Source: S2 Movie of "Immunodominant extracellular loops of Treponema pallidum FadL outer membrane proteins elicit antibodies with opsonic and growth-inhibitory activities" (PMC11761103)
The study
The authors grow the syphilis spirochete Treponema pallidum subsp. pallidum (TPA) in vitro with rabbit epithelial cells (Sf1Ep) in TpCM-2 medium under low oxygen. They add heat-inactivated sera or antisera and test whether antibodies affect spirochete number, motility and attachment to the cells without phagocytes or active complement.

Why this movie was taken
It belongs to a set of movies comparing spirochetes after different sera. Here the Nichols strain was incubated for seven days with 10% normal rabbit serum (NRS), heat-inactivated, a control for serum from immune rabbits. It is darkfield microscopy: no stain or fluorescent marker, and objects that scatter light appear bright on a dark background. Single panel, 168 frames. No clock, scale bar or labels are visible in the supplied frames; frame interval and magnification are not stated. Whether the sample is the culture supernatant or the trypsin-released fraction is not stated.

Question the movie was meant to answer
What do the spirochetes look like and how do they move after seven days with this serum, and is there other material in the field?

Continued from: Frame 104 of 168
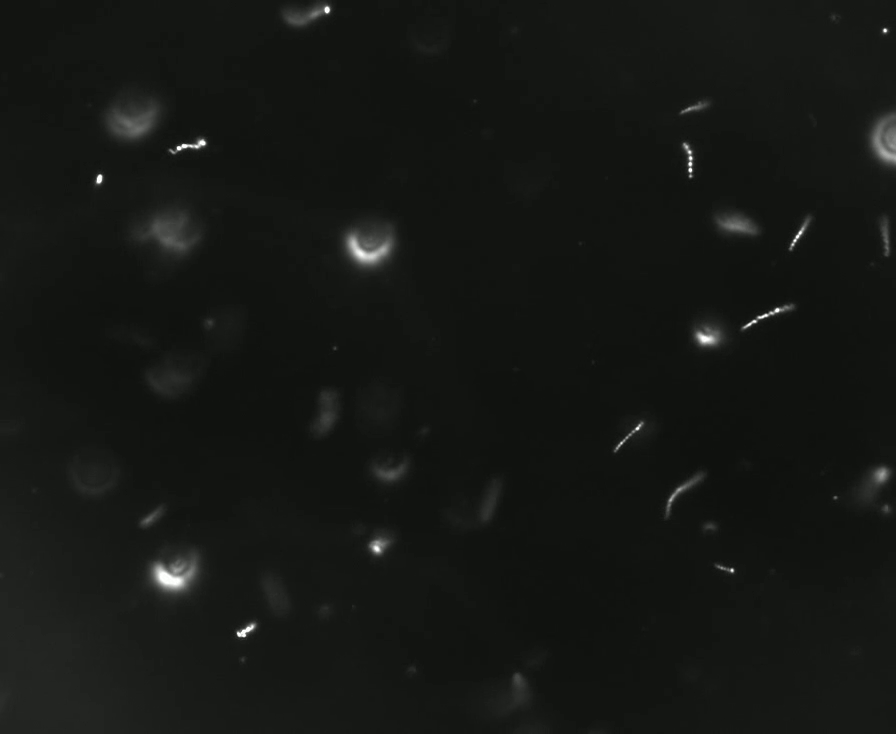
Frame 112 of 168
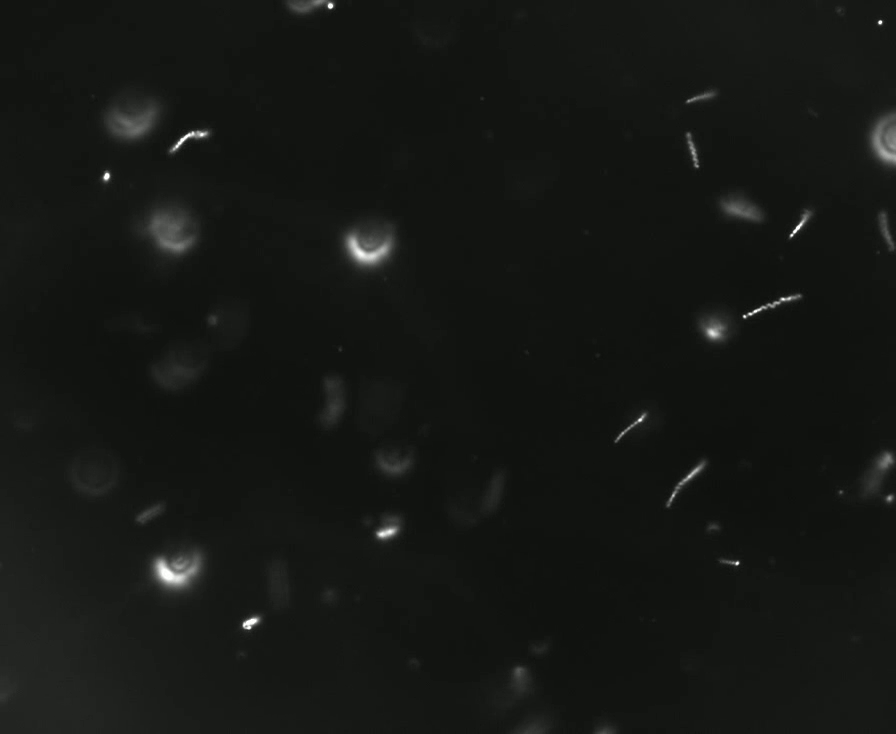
Several spirochetes keep bending and recovering, so flagellar torque is still working against an elastic cell cylinder. The long spirochete bows most clearly at frame 105, passes through a shallow S at 107, lies nearly straight at 108–109, bows to the same side at 111 and straightens again by 112. This six-frame return resembles the earlier cycle, but without a clear opposite bow it does not establish steady rolling.

The neighbour that had folded earlier straightens by 107, becomes slightly S-shaped by 109, straightens and bends again by 112. Across the field, the formerly knotted spirochete has drifted up beside a second stationary hazy body. It hooks at one end by 107, curls strongly over 109–110, zigzags at 111 and arches the opposite way by 112, a complete reversal in about two frames. Since these cells change on different schedules, a shared flow is unlikely to cause all the bending; each cell's own motors probably do.

A compact bright object in the lower part of the field lengthens into a short rod by 112, possibly a tilting spirochete. The cells still move with nearby particles, without clear swimming.

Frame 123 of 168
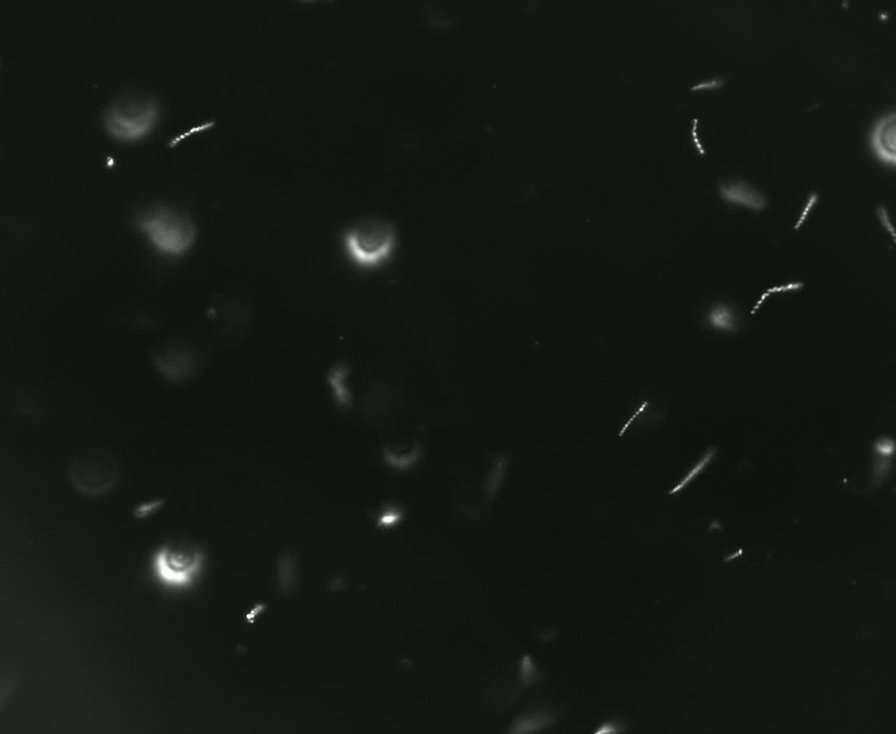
The long spirochete bends twice to the same side. It is only gently bowed at frame 114, bends sharply at 116–117, relaxes by 119, then bends again at 121–123. The bend lies at or somewhat nearer than mid-body to the pole beside its hazy neighbour, but tilt of that arm could shift its apparent place. Fluctuating torque from that pole's periplasmic filaments against an elastic cell cylinder could explain the repeats. However, its turns can still be followed between frames, so rolling is probably slow enough for one bend to stay on one side throughout.

The lower neighbour flips its bend every few frames before lying nearly straight by 123, so its rolling is much faster. In contrast, a shorter cell above the long one gradually takes up a C from about 119 and holds it, with evenly spaced turns, so activity differs from cell to cell. Across the field, the formerly knotted cell has opened out to a longer, evenly turned form and bows first one way at 117–118, then the other at 120.

Among the hazy bodies, one blurred rod sharpens into a kinked form by 121–123 and is probably a spirochete nearing focus. The compact rod at the lower edge of the group resolves into separate bright points, strengthening the case for a tilted spirochete. Cells still drift together with particles, without clear swimming.

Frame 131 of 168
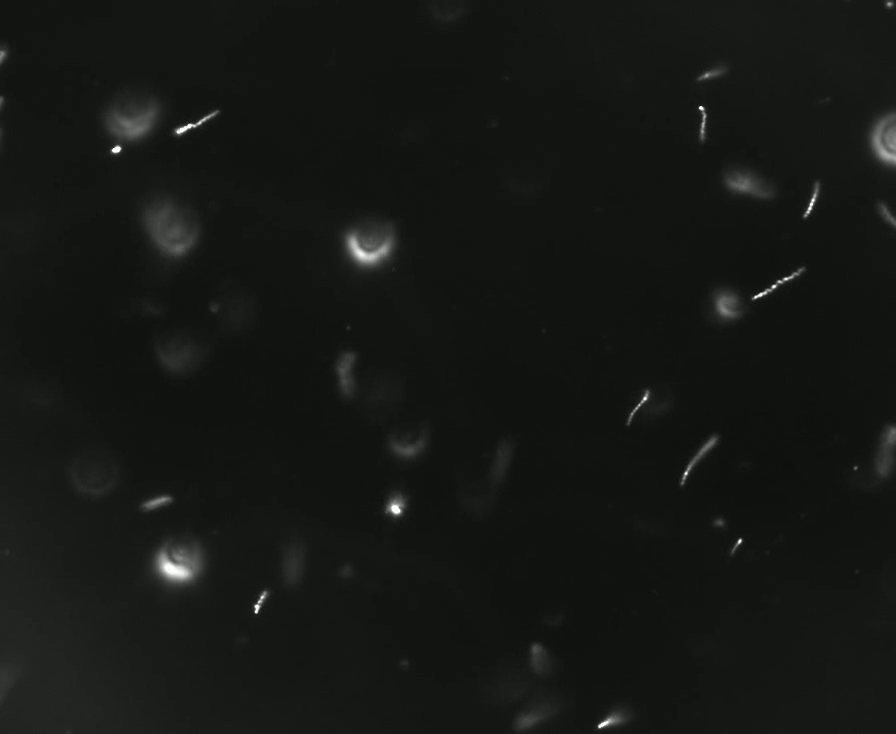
The long spirochete now goes quiet while its neighbours keep bending, so flagellar loading varies from cell to cell even within the same drift. This cell opens most of its bend by frame 124 and stays nearly straight from 126 to 131, with visible turns that can mostly be followed from frame to frame. The release could be elastic recoil as torque at the bent pole falls, or a slow roll that turns the bend into the line of sight. As in the earlier pause, straightness need not mean stopped motors.

The shorter cell above it loses its C by about 126 and keeps only a small hook at one end, so that held curve was also reversible. Across the field, the formerly knotted cell, still near the second stationary hazy body, straightens, arches at 127–130 and is straight again by 131. The lower neighbour arches at 128, is straight at 130 and arches again at 131.

The compact rod near the lower edge lengthens into a row of bright turns, further supporting a tilting spirochete. A bright streak nearer mid-field rounds to a point, and could be a tilting cell or a particle. Displacement still matches particle drift.

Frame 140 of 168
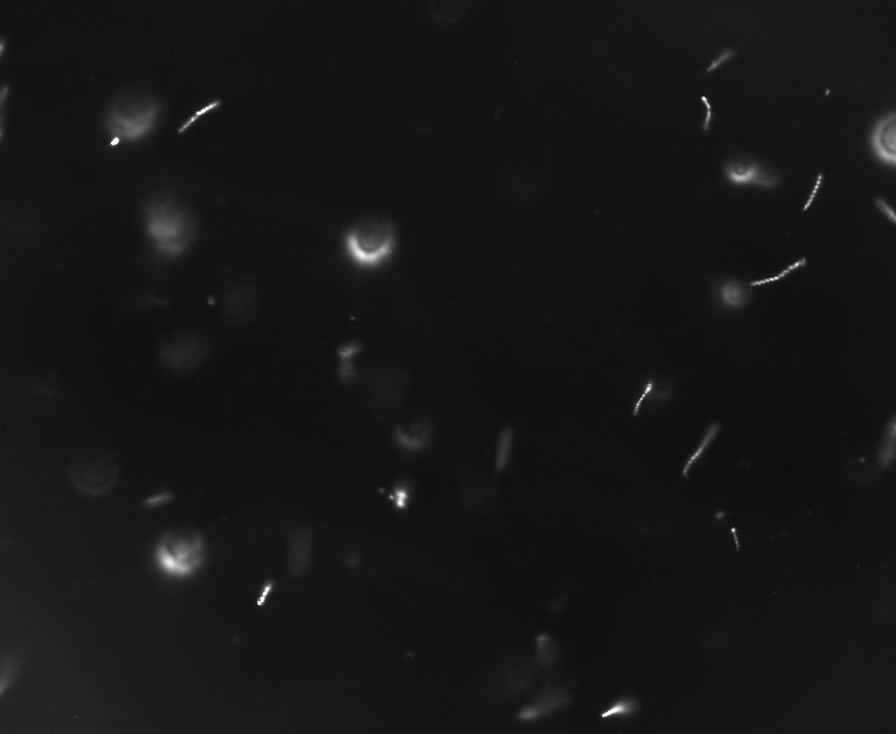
The formerly knotted spirochete, across the field near its stationary hazy body, now flips its mid-body bend in a regular order. It bows one way at 132, the other at 135, back at 138 and over again towards 140, so a full cycle takes about six frames. Alternation to both sides fits a bent cell rolling under steady flagellar torque better than a load followed by recoil. Its evenly turned body contrasts with the coarse, hooked form it had earlier.

The long spirochete comes out of its quiet spell: it stays nearly straight to 134, then flexes from 135 and holds a shallow kink near mid-body to 140, with its turns intact and mostly traceable, so it still seems to roll slowly. The short hooked cell above it bends more by 139–140. A blurred, kinked rod in mid-field changes its fold at 134–135 and keeps the new shape, so it is probably a flexing spirochete out of focus. A short cell with a persistently bright tip swings round in the plane, ending slanted the other way, without passing end-on.

The bright mid-field object resolves into several clustered points with small satellites, so a tilting cell now looks less likely than a small clump of debris or precipitate. Cells still drift with particles.

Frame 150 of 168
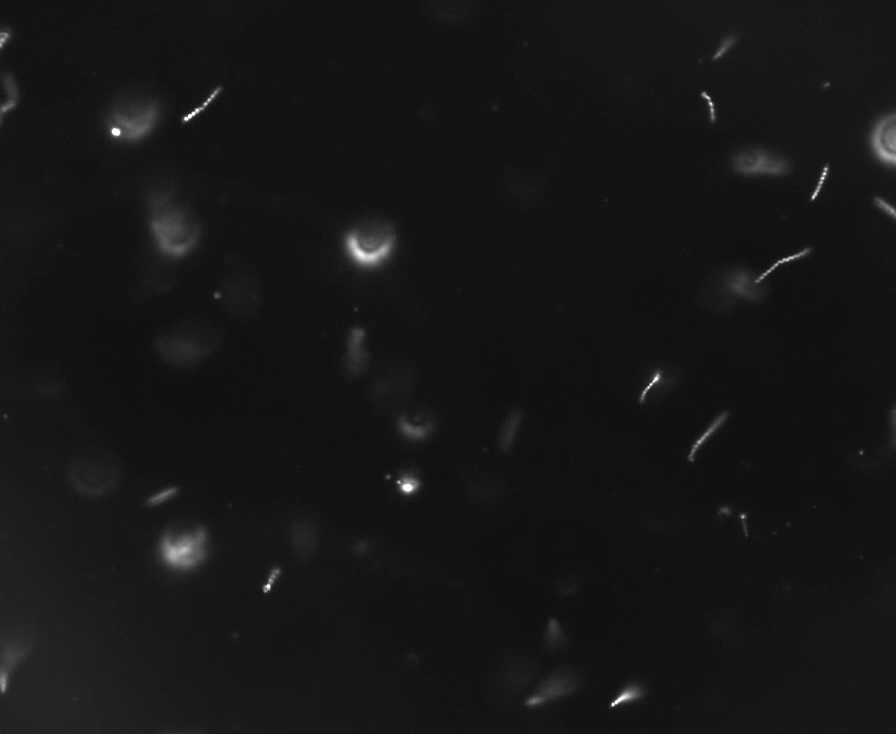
The long spirochete returns to brisk rolling, so the slow spell was temporary. Its shallow kink reverses by frames 142–143, straightens over 145–148, then returns by 149–150 on the same side as at 143. Its turns again change pattern from one frame to the next, and it regains its full visible length with finer, closer spacing. Rolling of a flexible, bent cell probably explains the reversal, and the change in body shape suggests that flagellar torque on the cell cylinder changed with it.

The formerly knotted cell, across the field, bows one way at 142, the other at 145, back at 147–148 and over by 150, keeping its cycle of about six frames. The short hooked cell above the long one opens from 143 to 147, then curves again. The blurred mid-field rod unfolds by 145, strengthening its identification as a flexing, out-of-focus spirochete.

The clustered bright object switches between lobed and compact forms with its satellites still alongside, as a tumbling clump might; an end-on spirochete carrying particles remains possible. Drift still explains net displacement.

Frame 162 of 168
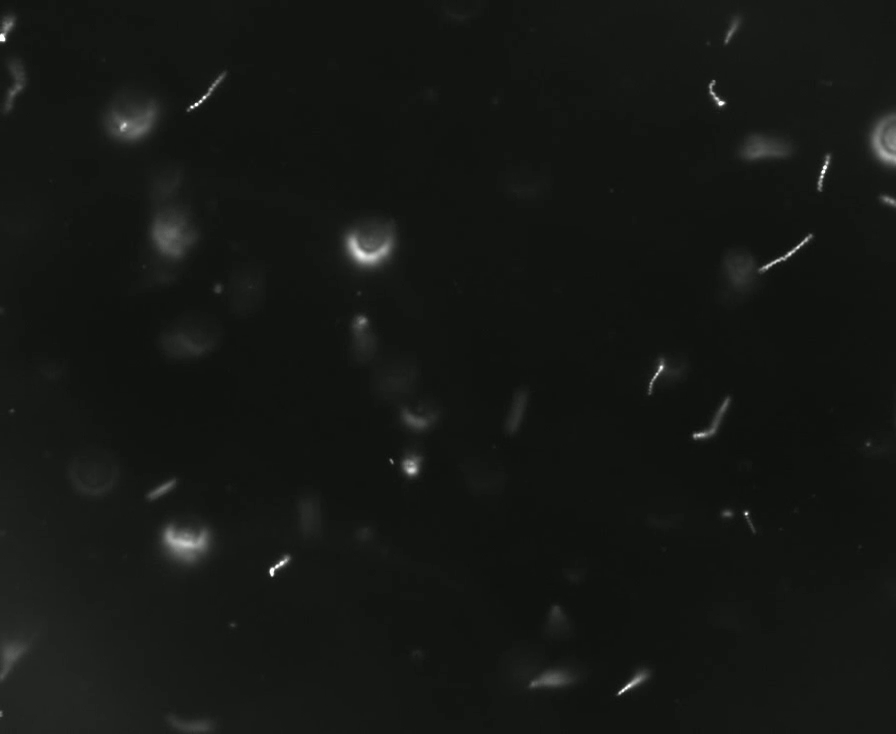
Two spirochetes on opposite sides of the field now flip their bends steadily, while a third carries a hooked end. The long cell bows one way at frames 152–153, the other at 156, straightens over 158–160 and bows back slightly by 162. The formerly knotted cell bows one way at 154, the other at 156–157, back at 159–160 and over by 162, still cycling in about six frames. Alternation in both fits bent cells rolling under flagellar torque, on their own schedules rather than in a shared flow.

The lower neighbour hooks one end at 153–157, looks almost straight at 158, and shows a sharp L again by 161–162. Its hooked end brightens and shortens around 160, as if pointing along the line of sight, so a rolling cell with a curled pole would explain this; repeated loading by that pole's periplasmic filaments is also possible. The short hooked cell above the long one passes from one curve through nearly straight to a tight opposite curve. The tilted cell near the lower edge swings round, with turns resolved and one end kinked.

The clustered object keeps a satellite while changing lobes, favouring a tumbling clump. Drift still explains net displacement.

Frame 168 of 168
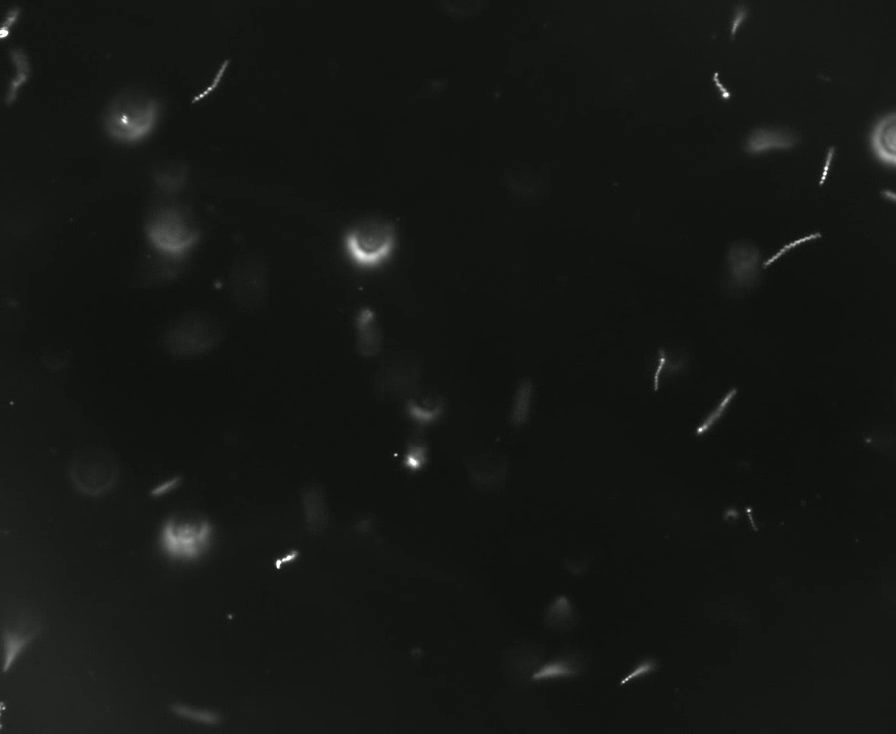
The lower neighbour's hook behaves like a curled pole turning with a rolling cell. Its sharp L opens by frame 163, the hooked end becomes a thick bright spot at 164–166, as if that arm points along the line of sight, and the cell looks straight with one bright end by 168. Some elastic recoil may contribute.

The long spirochete kinks one way at 164–165, bows the other way at 166–167 and is back by 168, so it is still rolling briskly. The formerly knotted cell across the field bows one way at 164–165 and the other by 167–168, while the short hooked cell opens from its C. The clustered object brightens and dims repeatedly beside its satellite, leaving clump or end-on spirochete unresolved.

At the end of the movie, several cells after seven days in normal serum remain separate, helical and flexing among other material, while the neighbour between the long and lower cells still shows fixed turns. Swimming is not shown, and any antibody effect requires the immune-serum movie.

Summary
*Treponema pallidum* moves by turning flagellar filaments inside its periplasm, and their torque rolls and bends an elastic, helical cell cylinder. After seven days in normal rabbit serum, several cells in view still did this throughout the movie (times are frame numbers, as the interval is unknown). The long spirochete flipped its mid-body bend from side to side, at times about every seven frames (27–76). It then slowed: from about 78 to 140 its turns could mostly be followed between frames, looked coarser, and the cell lay nearly straight at 85–93 and 126–134. Brisk flipping returned from about 141. The formerly knotted cell folded almost to a right angle at 38 and lay straight with even turns by 49. It became hooked and coarse again (60–110), then opened out and flipped its bend about every six frames (127–168), so its early distortion was not lasting damage. A lower neighbour folded sharply at 90 and recovered; its later hook (153–168) was probably a curled pole turning with a rolling cell. Neighbours bent on different schedules, and one cell among them kept its turns fixed throughout, which argues for each cell's own motors rather than shared flow. Net displacement matched nearby particles, so drift explains most travel.

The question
The movie answers partly. Many spirochetes keep thin, regularly coiled bodies (1, 49, 131, 168), remain mostly separate, and bend and recover (27–36, 38–49, 90–98). They show flexing and probably rolling, but no clear swimming. Not all are active: a neighbour between the long and lower cells, with a bright spot near one pole, shows fixed turns and only gradual curvature change. Other material is present: compact bright particles, a probable clump with satellites (140–168), and hazy bodies, some of which stay put and are probably stuck to the glass. Some hazy or compact forms sharpened into spirochetes, so appearance alone does not identify debris. In the companion immune-serum movie, sampled frames show fewer sharp elongated forms (1–4 against 8–13 here) and more compact particles (26–34 against 8–15), but these are single fields. The movie cannot give the motile fraction, cell number, attachment to Sf1Ep cells or the effect of antibody, which needs counts from many fields.

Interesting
1. Two cells switched between a finer, longer form whose bend flips every few frames and a shorter, coarser one: the long spirochete was coarse at about 80–140, the formerly knotted cell before 36 and again at about 60–110. In the long cell, the turns looked further apart while the visible length fell, which tilt alone would not give. A change in how the filaments at the two poles turn relative to each other could explain this, but it is a guess. High-speed tracking of helix rotation, with focal stacks, would test it.

2. The long spirochete often bends near its middle. It may be predivisional, with a more flexible midpoint, but the formerly knotted cell also hinges near mid-body and is about five-sixths as long, and the lower neighbour is about nine-tenths as long, so its length is not exceptional. No constriction is visible and my confidence is low. Membrane labelling, cryo-electron tomography or long-term imaging through division would test this.

3. At least two cells carry a persistent bright spot at or near one pole, and neither shows rapid bending: the neighbour with fixed turns, and a short cell near the lower edge that only swings and tilts. The spot could be an adhering particle, a membrane bleb (cryo-electron microscopy has shown blebs on cultured *T. pallidum*, PMC6020297) or a curled end. The persistence is clear; a link with lost motility is a guess. Membrane dye and a viability stain on the same cells would test it.

